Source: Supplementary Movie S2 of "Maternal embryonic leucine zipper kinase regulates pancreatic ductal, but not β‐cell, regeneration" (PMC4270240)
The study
The authors study MELK in the injured adult mouse pancreas using reporter and kinase-domain-deleted mice, and test its role in cell migration in culture with the human pancreatic ductal adenocarcinoma line Panc-1.

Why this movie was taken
It is one of a pair of scratch-assay time-lapses. Clonal Panc-1 cells carrying a lentivirus were grown to confluence and scratched in a line with a 10 µl pipette tip. One movie of the pair has MELK shRNA, the other a scrambled control shRNA; the paper does not clearly say which is S2, so the treatment here is unsure. Grey is transmitted light (the paper's stills are called phase contrast); red is nuclear mCherry, expressed from the same lentivirus. Single panel, with the scratch running horizontally. The methods give 10 min intervals for 21 h, but the printed clock runs from 0 to 4100 min. The scale bar appears to read 500 µm.

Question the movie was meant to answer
How do cells at the two edges of the scratch behave over time, including their protrusions, and does this depend on MELK level?

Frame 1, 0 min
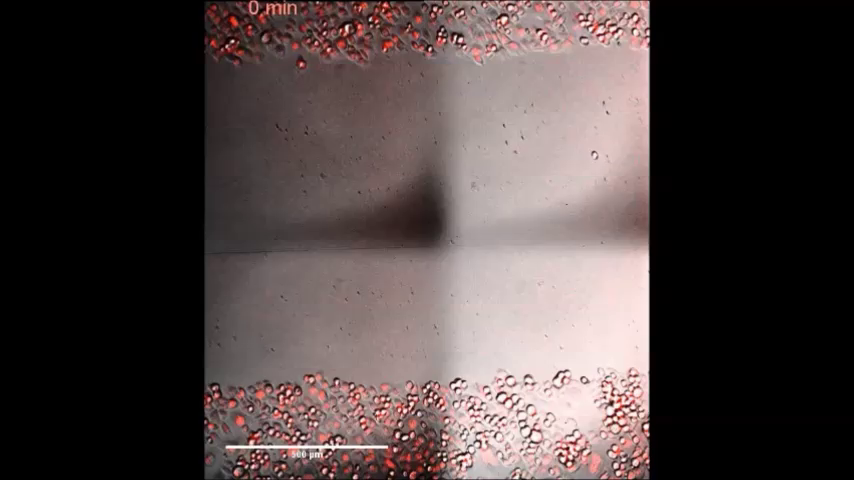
Two sheets of Panc-1 cells, a human pancreatic ductal adenocarcinoma line, face each other across a strip of dish cleared by the pipette tip, and they have not yet begun to close it. In other epithelial and carcinoma cultures, cells that lose neighbours on one side polarise toward the free space. Rac and Arp2/3-driven actin pushes out lamellipodia, integrin adhesions grip the substrate, and myosin pulls the body forward, while cell-cell junctions determine whether followers come along as a sheet or cells leave singly. Division can also help fill the gap. The experiment asks whether the kinase MELK alters this response; whether these cells carry MELK or control shRNA is unsure. Nuclear mCherry reports the lentivirus, not MELK level.

At time zero the gap is about 1 mm wide and almost cell-free, so closing it would take sustained migration. Flat, spread cells form both sheets, and some at the upper margin are already elongated, but broad lamellipodia are not evident. A few flat cells deep in the lower sheet carry mCherry-positive nuclei two to three times wider than their neighbours', one of them two-lobed, so giant, probably polyploid cells are present from the start. Many rounded, refractile cells sit singly or in clusters on the sheets, especially the lower one. They are probably loosely attached, scraped-up or dying cells, with some perhaps in mitosis; one frame cannot separate these.

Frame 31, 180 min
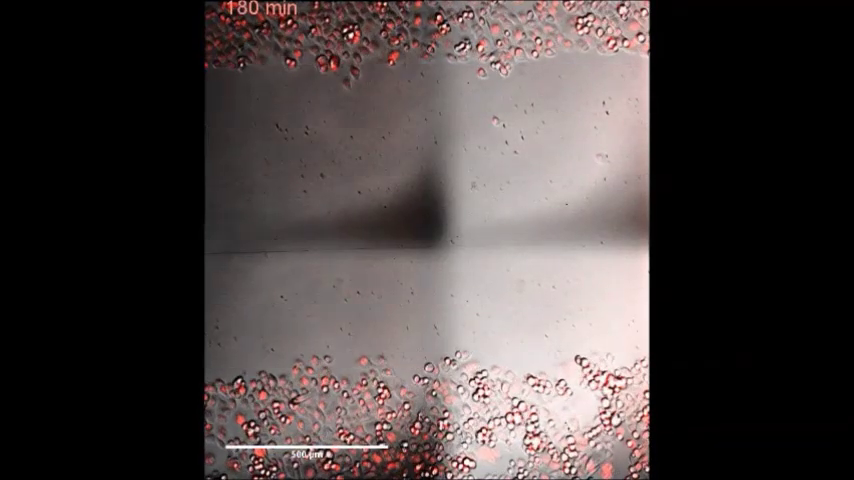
Both sheets have begun to invade the gap, without a long lag: individual cells already jut from the upper margin by about 60-100 min. By 180 min the foremost cells lie roughly 50 µm beyond the original edges, though most of the strip is still open. The advance is ragged, led by single cells and small groups still close to the sheet, which suggests loose collective migration. Rac-driven protrusion and integrin grip probably power it, but lamellipodia are barely resolved here.

Most rounded cells persist in clumps for three hours, longer than a typical mitosis, so few are likely to be dividing. The clumps shift and regroup, and those near the lower front move gapward, probably carried by the flat cells beneath. An isolated rounded cell in the gap flattens and loses its refractility in place, so it was viable and has spread. Another appears by 20 min away from either edge, probably settling from the medium, so not every cell in the gap has migrated there.

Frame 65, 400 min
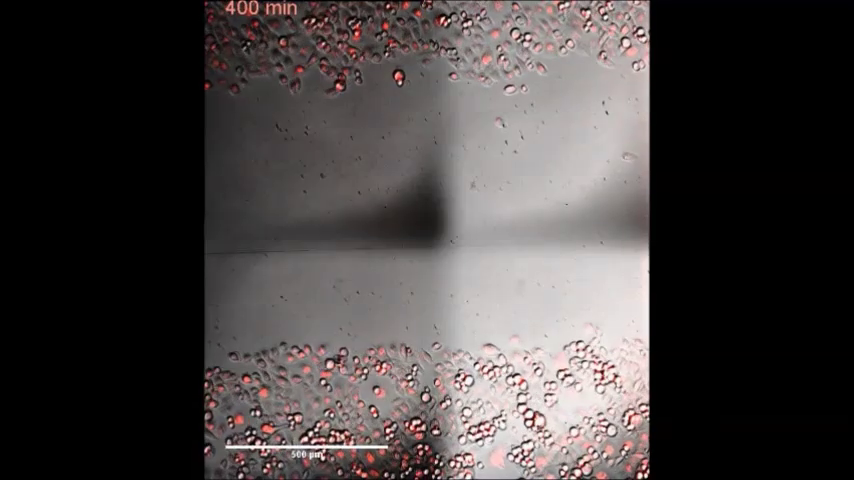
Both sheets keep advancing at a steady, modest pace, and the fronts are becoming more even as cells behind the first leaders catch up. Each edge gains roughly 50 µm in 220 min, about 15 µm/h, leaving a gap of about 0.8 mm. The foremost cell of the upper sheet gains little while its neighbours draw level, and bays in the lower front fill in. Cells just behind the margins are more elongated and, in places, more widely spaced, so movement and spreading probably drive the advance more than division does.

An isolated cell in the gap elongates and crawls about 80 µm parallel to the edges, while another barely moves. Lone cells can therefore match the front's speed without heading across the gap; the sheets' direction probably comes from having neighbours on only one side.

Rounded clumps persist and rearrange into chains. One strongly mCherry-positive cell at the upper front has rounded up; mitosis, detachment and death all remain possible.

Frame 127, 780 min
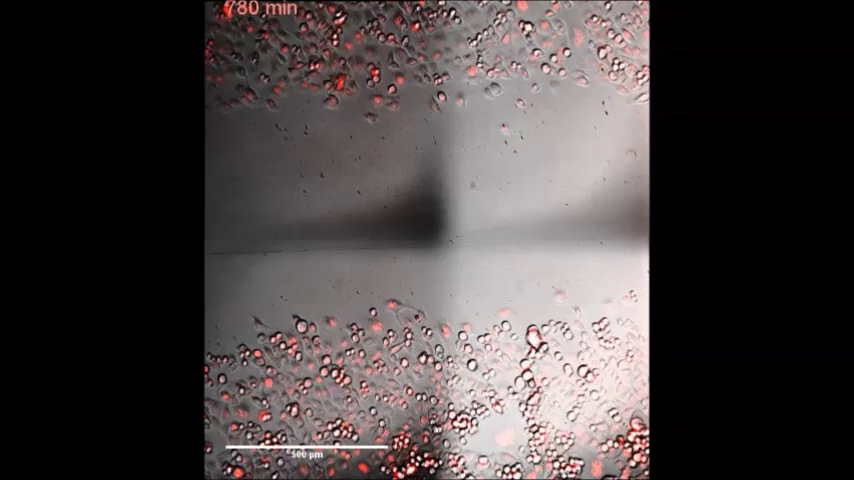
The two sheets are still closing the gap, but no longer quite equally. The lower sheet gains roughly 80 µm in 380 min, while the upper gains about 60-70 µm (near 10 µm/h), leaving a gap of about 0.65 mm. The fronts turn ragged again, so the earlier evening-out was temporary.

The strongly mCherry-positive cell that had rounded up at the upper front most likely divides: it lengthens into a chain of bodies by 430 min, and by 550 min two flat positive cells lie in its place and move apart. The one nearer the gap then leads the front, and a thin process over 50 µm long lies beside it around 700 min. In the lower sheet, a large flat positive cell rounds up near 560 min to about 50 µm wide and is still round some 200 min later, before loose cells crowd around it.

Leaders work in bouts. One positive cell at the lower front advances about 75 µm by 600 min, then stalls as its neighbours catch up. A cell beside it spreads a broad, thin lamella with an arched edge, consistent with Arp2/3-driven protrusion. The two isolated cells in the upper gap show little net movement.

Most rounded cells persist after 13 h, so few of them are mitotic.

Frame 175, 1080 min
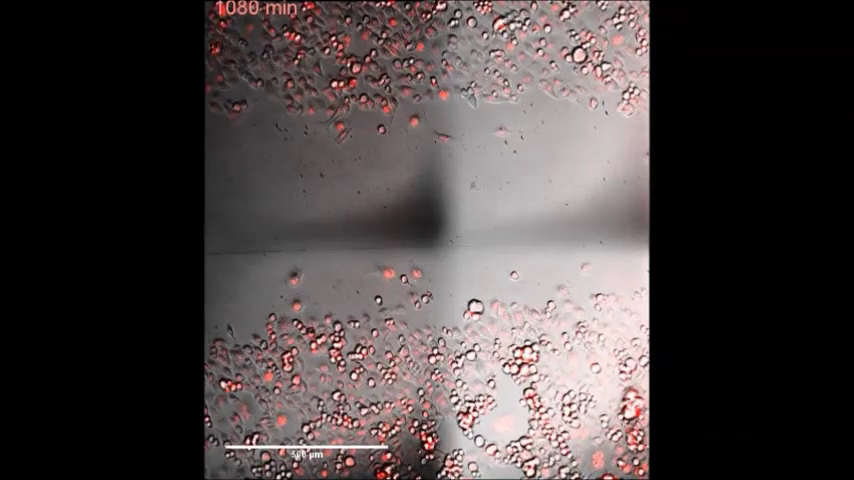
The gap is now being entered ahead of both sheets by cells breaking free singly or in pairs, so junctions between these cells are probably weak enough for leaders to part from followers. The sheet margins move less, about 30 µm (upper) and 20-60 µm (lower), and stand about 0.6 mm apart, while the scouts are only about 0.4 mm apart.

At the lower front, the mCherry-positive leader beside the arched lamella gains about 60 µm in 100 min. As it goes, it stays joined to the cells behind by a thread whose rear end hardly moves while the leader pulls away, stretching it to about 150 µm by 860 min. The leader lets go by about 910 min, so this is a trailing tail with slow rear release, not a protrusion. A second positive cell from behind covers about 160 µm (roughly 30 µm/h) and draws level, so the pair formed by migration, not division. Rounded cells travel beside them and are probably carried.

A smooth area in the lower sheet, centred on a giant mCherry-positive nucleus, enlarges toward the gap. It may be bare dish left by departing cells, the giant cell's own very thin body, or both. Well behind the upper margin, another large flat positive cell rounds up by about 1010-1040 min.

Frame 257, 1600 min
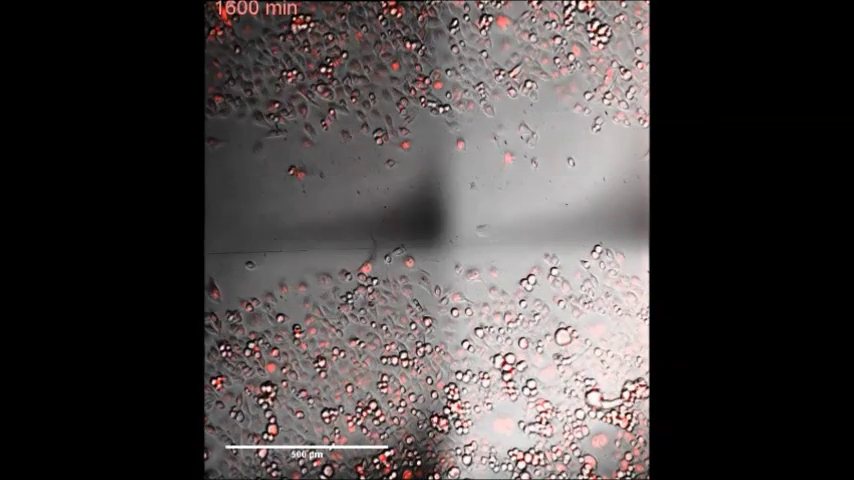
The sheets are catching up with the cells that broke away. Followers refill the lower front, which advances about 110 µm; the upper gains about 60-80 µm. The margins are now about 0.4-0.45 mm apart, still ragged and loosely connected.

The longest thin processes are trailing tails. By 1420 min the mCherry-positive lower leader has one about 150 µm long, and a scout from the upper front has one over 100 µm. In both, the far tip stays put while the cell body moves away along the gap: the scout's nucleus shifts about 100 µm between 1350 and 1550 min with its tip fixed. The rear is therefore slow to release, a step that usually needs adhesion turnover and Rho-driven myosin contraction, neither visible here. The leader's tail comes free near 1450 min and is gone by 1510 min, the scout's by 1600 min. The leader then moves back toward its sheet, with a new process pointing into the gap that is either a fresh protrusion or another tail.

The smooth area around the giant cell in the lower sheet shrinks as neighbours crowd in. The large cell that rounded up in the upper sheet becomes lobed by 1110 min and by 1250 min has flattened with a broad, multilobed mCherry signal, which suggests a division that failed. Fewer rounded cells cover the lower front, through spreading, dispersal or loss.

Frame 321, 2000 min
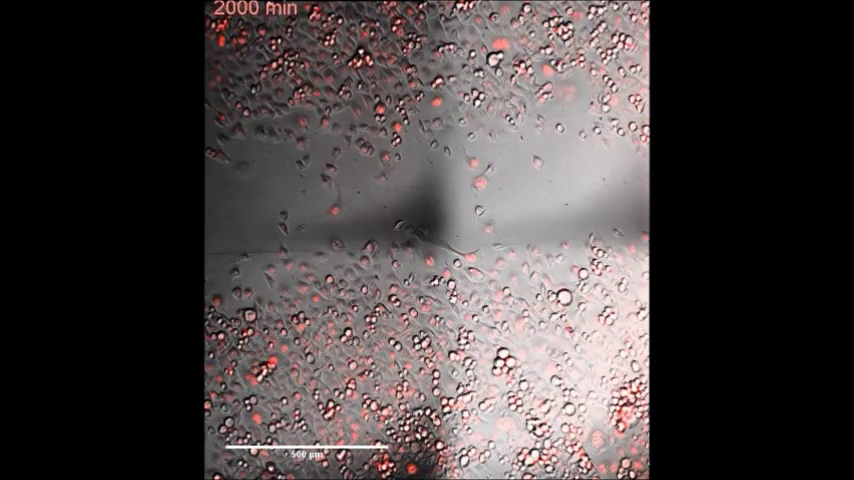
The gap is now being colonised from both sides, with scouts from opposite edges reaching about the same depth. Followers narrow the distance between the margins to roughly 0.3 mm, and the lower sheet still gains more than the upper.

Scouts move fast but change direction. The mCherry-positive upper scout crosses about 90 µm of gap by about 1860 min and also travels about 100 µm parallel to the edges, with long processes fore and aft. The lower leader, probably the same cell as before, covers about 300 µm (near 45 µm/h), mostly along the gap. By 1870 min its long process lies behind it, another trailing tail left where rear adhesions release slowly. Speed therefore isn't limiting closure; persistence across the gap is.

A very large rounded body behind the lower front shifts about 120 µm gapward by 1870 min, then stops, while a clump farther back barely moves. If both are carried passively, movement is concentrated near the front.

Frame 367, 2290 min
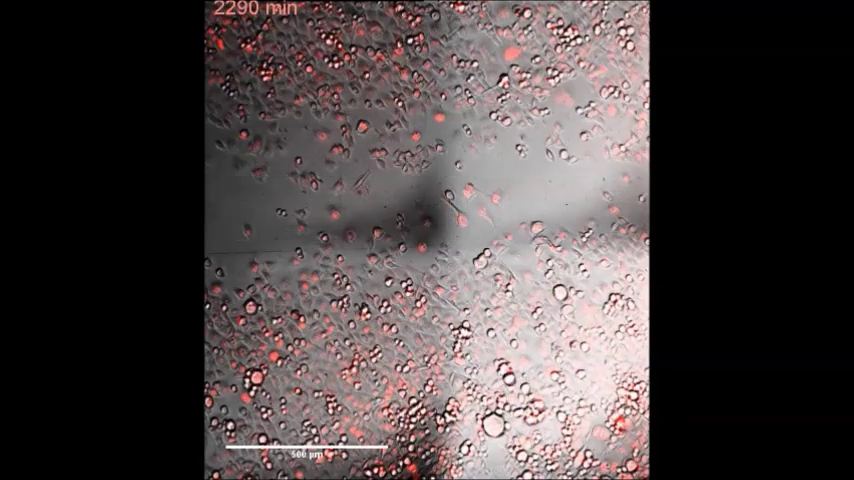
The gap has become a shared zone, with cells from both sheets intermingling in its middle. Followers bring the margins to roughly 0.2 mm apart, and the two sheets now gain similar distances, around 50 µm each, so the lower sheet's lead was not a fixed property of that edge. A compact group of cells joins the upper front, while two mCherry-positive upper scouts move deeper, one by about 110 µm and the other by about 30 µm. A positive cell from the lower front enters the gap, gaining about 130 µm (near 30 µm/h) by 2240 min, then stops advancing.

Another positive scout in mid-gap loses its long processes by about 2200 min and barely moves, so it has probably lost polarity for now; losing a process need not bring net movement.

Behind the lower front, the giant flat positive cell at the centre of the smooth area draws its mCherry signal into a compact disc by about 2150 min and rounds up between 2240 and 2290 min into a body about 70 µm wide. It may be a polyploid cell entering mitosis, but detachment or death would look similar. A rounded cell in the gap becomes a close doublet near 2290 min, a candidate division.

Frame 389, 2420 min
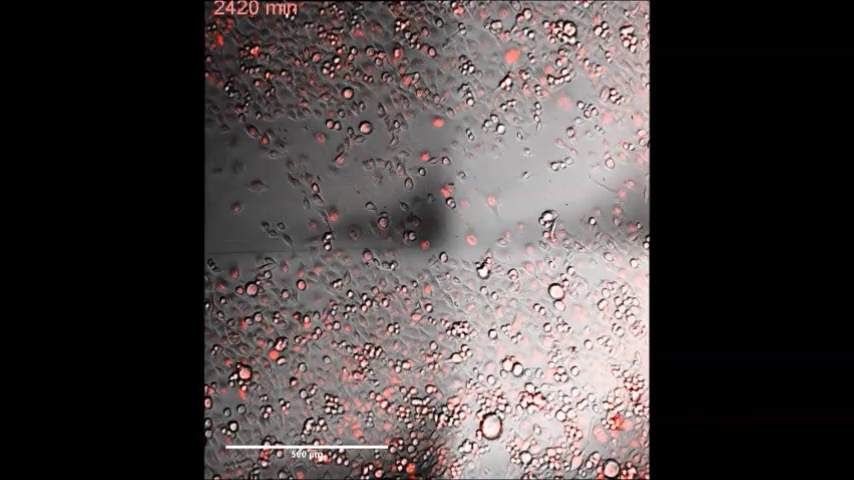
Cells in the gap keep mixing, but most of this movement is local, and the margins close little over 130 min. The compact group that joined the upper front loosens into separate cells, so contact between these cells is temporary. In mid-gap, an mCherry-positive scout moves about 70 µm (near 30 µm/h) toward the lower sheet. The thin process linking it to a rounded neighbour lengthens as it goes and thins out by about 2400 min, probably a tail whose adhesion gave way.

Division is now visible near the upper front. The doublet that formed in the gap near 2290 min flattens into two separate cells by about 2410 min, so it was most likely a completed division that adds a cell to the gap. Two rounded neighbours change next: one has a doublet in its place by 2340 min, and the other lengthens and becomes two-lobed by about 2360-2390 min, timing that fits mitosis, though the crowded bodies are hard to follow.

At the lower front, a large cell about 40 µm wide that had rounded up near 2310 min gives way to a cluster of smaller bodies around 2370 min, either multipolar division or death by blebbing. The giant rounded cell is still undivided after at least 130 min, so a normal, quick mitosis looks less likely; mitotic arrest, detachment or death remain possible.

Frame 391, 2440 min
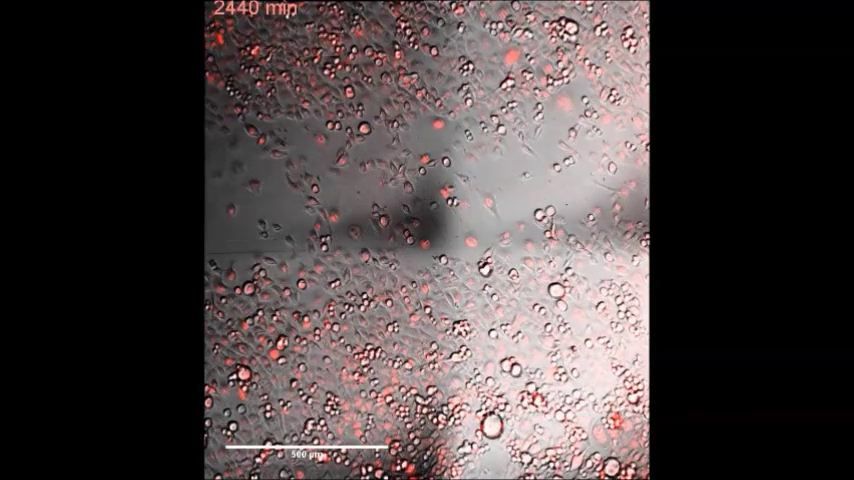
The cells do not measurably close the gap in these 20 min, and scouts in the middle shift by little more than 10 µm, as expected at the speeds seen so far. The clearest changes are in cell shape. At the lower front, an irregular refractile cluster resolves into two or three smooth, round bodies of unequal size. If this is the large cell that broke up near 2370 min, division, perhaps multipolar or uneven, becomes somewhat likelier than death by blebbing, but only respreading would show that the products are viable.

In mid-gap, a rounded cell beside an mCherry-positive scout shows a line across it and then two bodies, another candidate division; the split comes from within one isolated cell, so a neighbour coming into view is unlikely. Division therefore probably adds some cells to the gap, but the few cases seen so far cannot account for the sheets' earlier advance. The giant rounded cell remains undivided, which further weakens a normal mitosis.

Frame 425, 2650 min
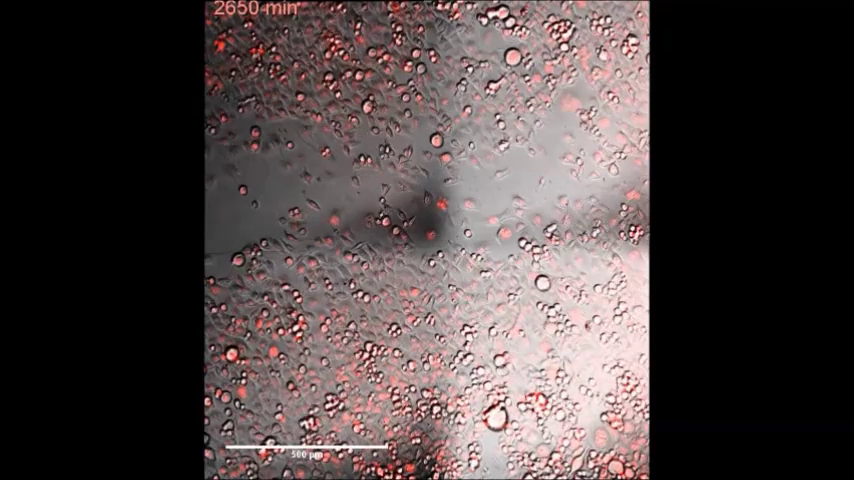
Large mCherry-positive cells at and behind the upper front are now letting go of their flat shape, while the sheets close the gap only slightly: the lower margin gains about 40 µm in places. One, at the front, creeps some 30-40 µm gapward, then rounds up between 2570 and 2610 min. Another, deeper in the sheet, rounds almost in place by 2650 min, to about 60 µm wide. Such quick rounding fits mitotic entry, when adhesions are released and cortical myosin tension rises, and their size makes polyploidy plausible; detachment or death could look similar. The giant rounded cell behind the lower front is still single after some 6 h, favouring arrest or death over normal mitosis.

The candidate daughters prove viable. In mid-gap, the doublet of 2440 min flattens into two thin cells by about 2500 min. At the lower front, the two largest rounded bodies flatten side by side between 2490 and 2510 min, each with mCherry signal, so that large cell most likely divided rather than died; loose cells then hide whether a membrane separates the two.

A rounded cell reaches the lower front, travelling about 90 µm gapward, while clumps farther back stay put. It is probably carried, again placing the movement near the edge.

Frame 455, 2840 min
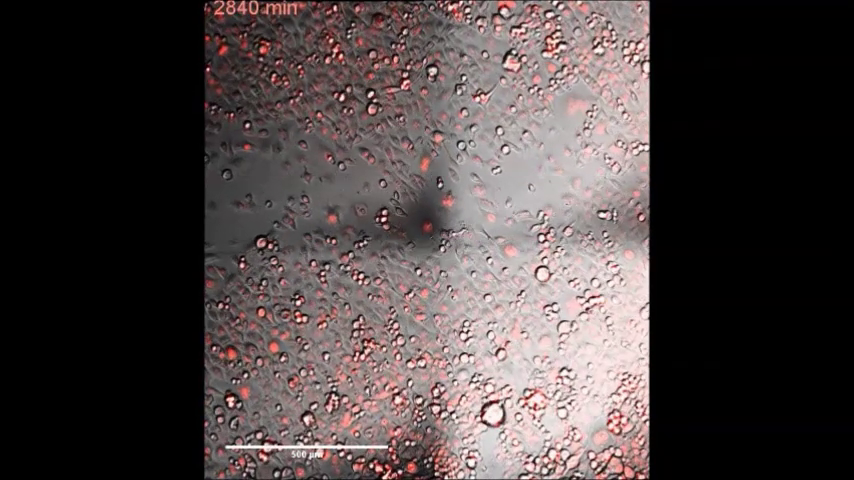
Large mCherry-positive cells that rounded up now meet different fates. At the upper front, the one that rounded by 2610 min develops two lobes by 2710 min, then becomes a single body again by 2770 min and flattens by 2800 min with an elongated, apparently two-part mCherry signal. That sequence fits mitosis in which the cleavage furrow forms and then regresses, leaving one binucleate, more polyploid cell, though the furrow itself is not labelled. Failed cytokinesis could help explain the giant cells here. The deeper large cell stays round until 2800 min, then turns knobbly by 2840 min, through either multipolar division or death by blebbing. The giant rounded cell behind the lower front is still single after some 9 h, too long for a normal mitosis.

Spindle-shaped cells from the upper front fill more of the central gap. One rounds by 2770 min and is a doublet by 2800 min, a candidate division. Mid-gap scouts barely move, while a positive cell backs about 50 µm into the lower sheet.

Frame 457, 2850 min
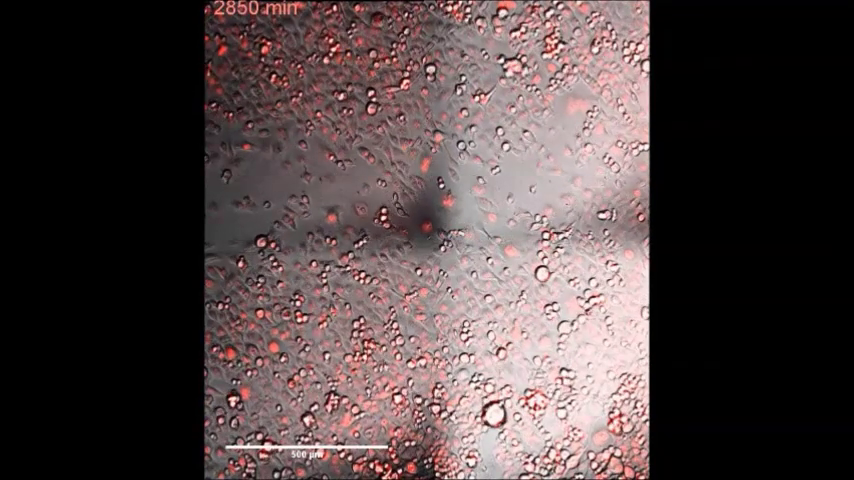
The sheets do not measurably advance in these 10 min, and the mid-gap scouts hold their places. At the speeds seen so far, only a few micrometres would be expected, so this does not mean migration has ended. Rounded cells on the lower sheet shift by about 10 µm and regroup while the flat cells beneath keep their pattern, which supports loose attachment. The giant rounded cell is still single.

The clearest shape changes are in cells that had already rounded up. In the gap, the doublet that formed from a spindle cell by 2800 min is still paired. It has merely turned so that its two bodies lie one beyond the other, so it is no new division, and neither body has begun to respread. The large cell deeper in the upper sheet, knobbly at 2840 min, now looks more like a cluster of small bodies; multipolar division and blebbing death both remain possible.

The overall rise in mCherry signal extends into cell-free areas, so it probably reflects background rather than new expression.

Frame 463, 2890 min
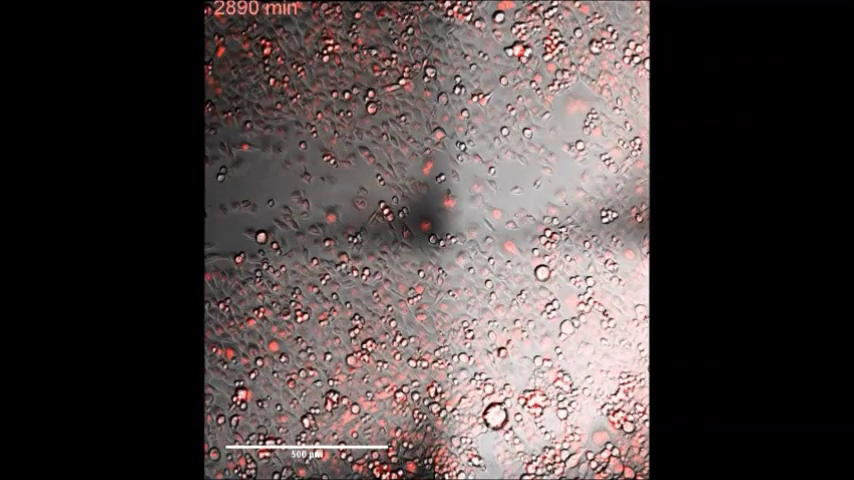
The cells between the sheets keep changing shape and attachment, while neither sheet measurably advances in 40 min. In mid-gap, an oval cell flattens as it moves about 30 µm toward the upper sheet, close to the scouts' fastest speeds but away from the opposite front. Direction, rather than motility, therefore still limits closure.

Beside the central spindle cells, an elongated pair gives way to a compact, rounded doublet by 2870 min. With two cell bodies already present, this is at least as likely to be neighbours releasing adhesion as a division. A nearby doublet turns by roughly a right angle but stays paired and rounded, so it is only loosely anchored and its origin remains open.

The probable binucleate cell near the upper front stays flat with a two-part mCherry signal, consistent with survival after failed cytokinesis. The knobbly mass deeper in that sheet becomes compact and shifts about 40 µm away from the gap, making detachment or death likelier than productive multipolar division. The giant rounded cell remains single.

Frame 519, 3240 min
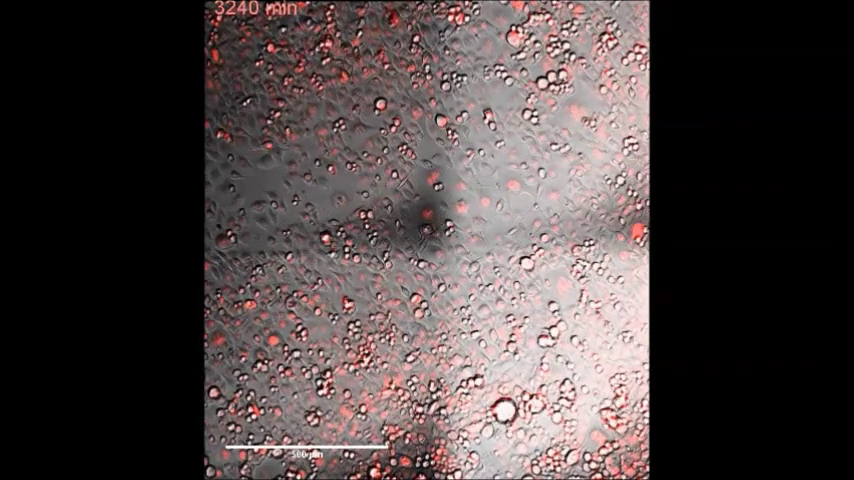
The sheets are linking up through the cells between them, leaving the bare strip as patches rather than a continuous lane. One mCherry-positive cell from the lower front travels about 165 µm almost straight toward the upper sheet by 3120 min (near 45 µm/h overall, faster in its last 100 min), then nearly stops. Individual cells can therefore persist across the gap; the other mid-gap scouts shift only about 30-50 µm in six hours. Its stop among other cells may reflect contact inhibition.

The likely binucleate cell stays flat and moves about 35 µm gapward, so failed cytokinesis probably did not abolish its motility. The small doublet beside it is still a tight, rounded pair some 7 h after it formed, so that candidate division has added no spread cells.

More large cells are round in and near the upper front. Two, conspicuous by 3120 min, are still single two hours later, leaving slow mitosis, arrest or detachment possible. Behind the lower front, a large rounded cell gains a similar neighbour by 3000 min, but neither clearly respreads, so division is unproven. The giant rounded cell, still single after about 16 h, drifts roughly 40 µm, favouring weak attachment.

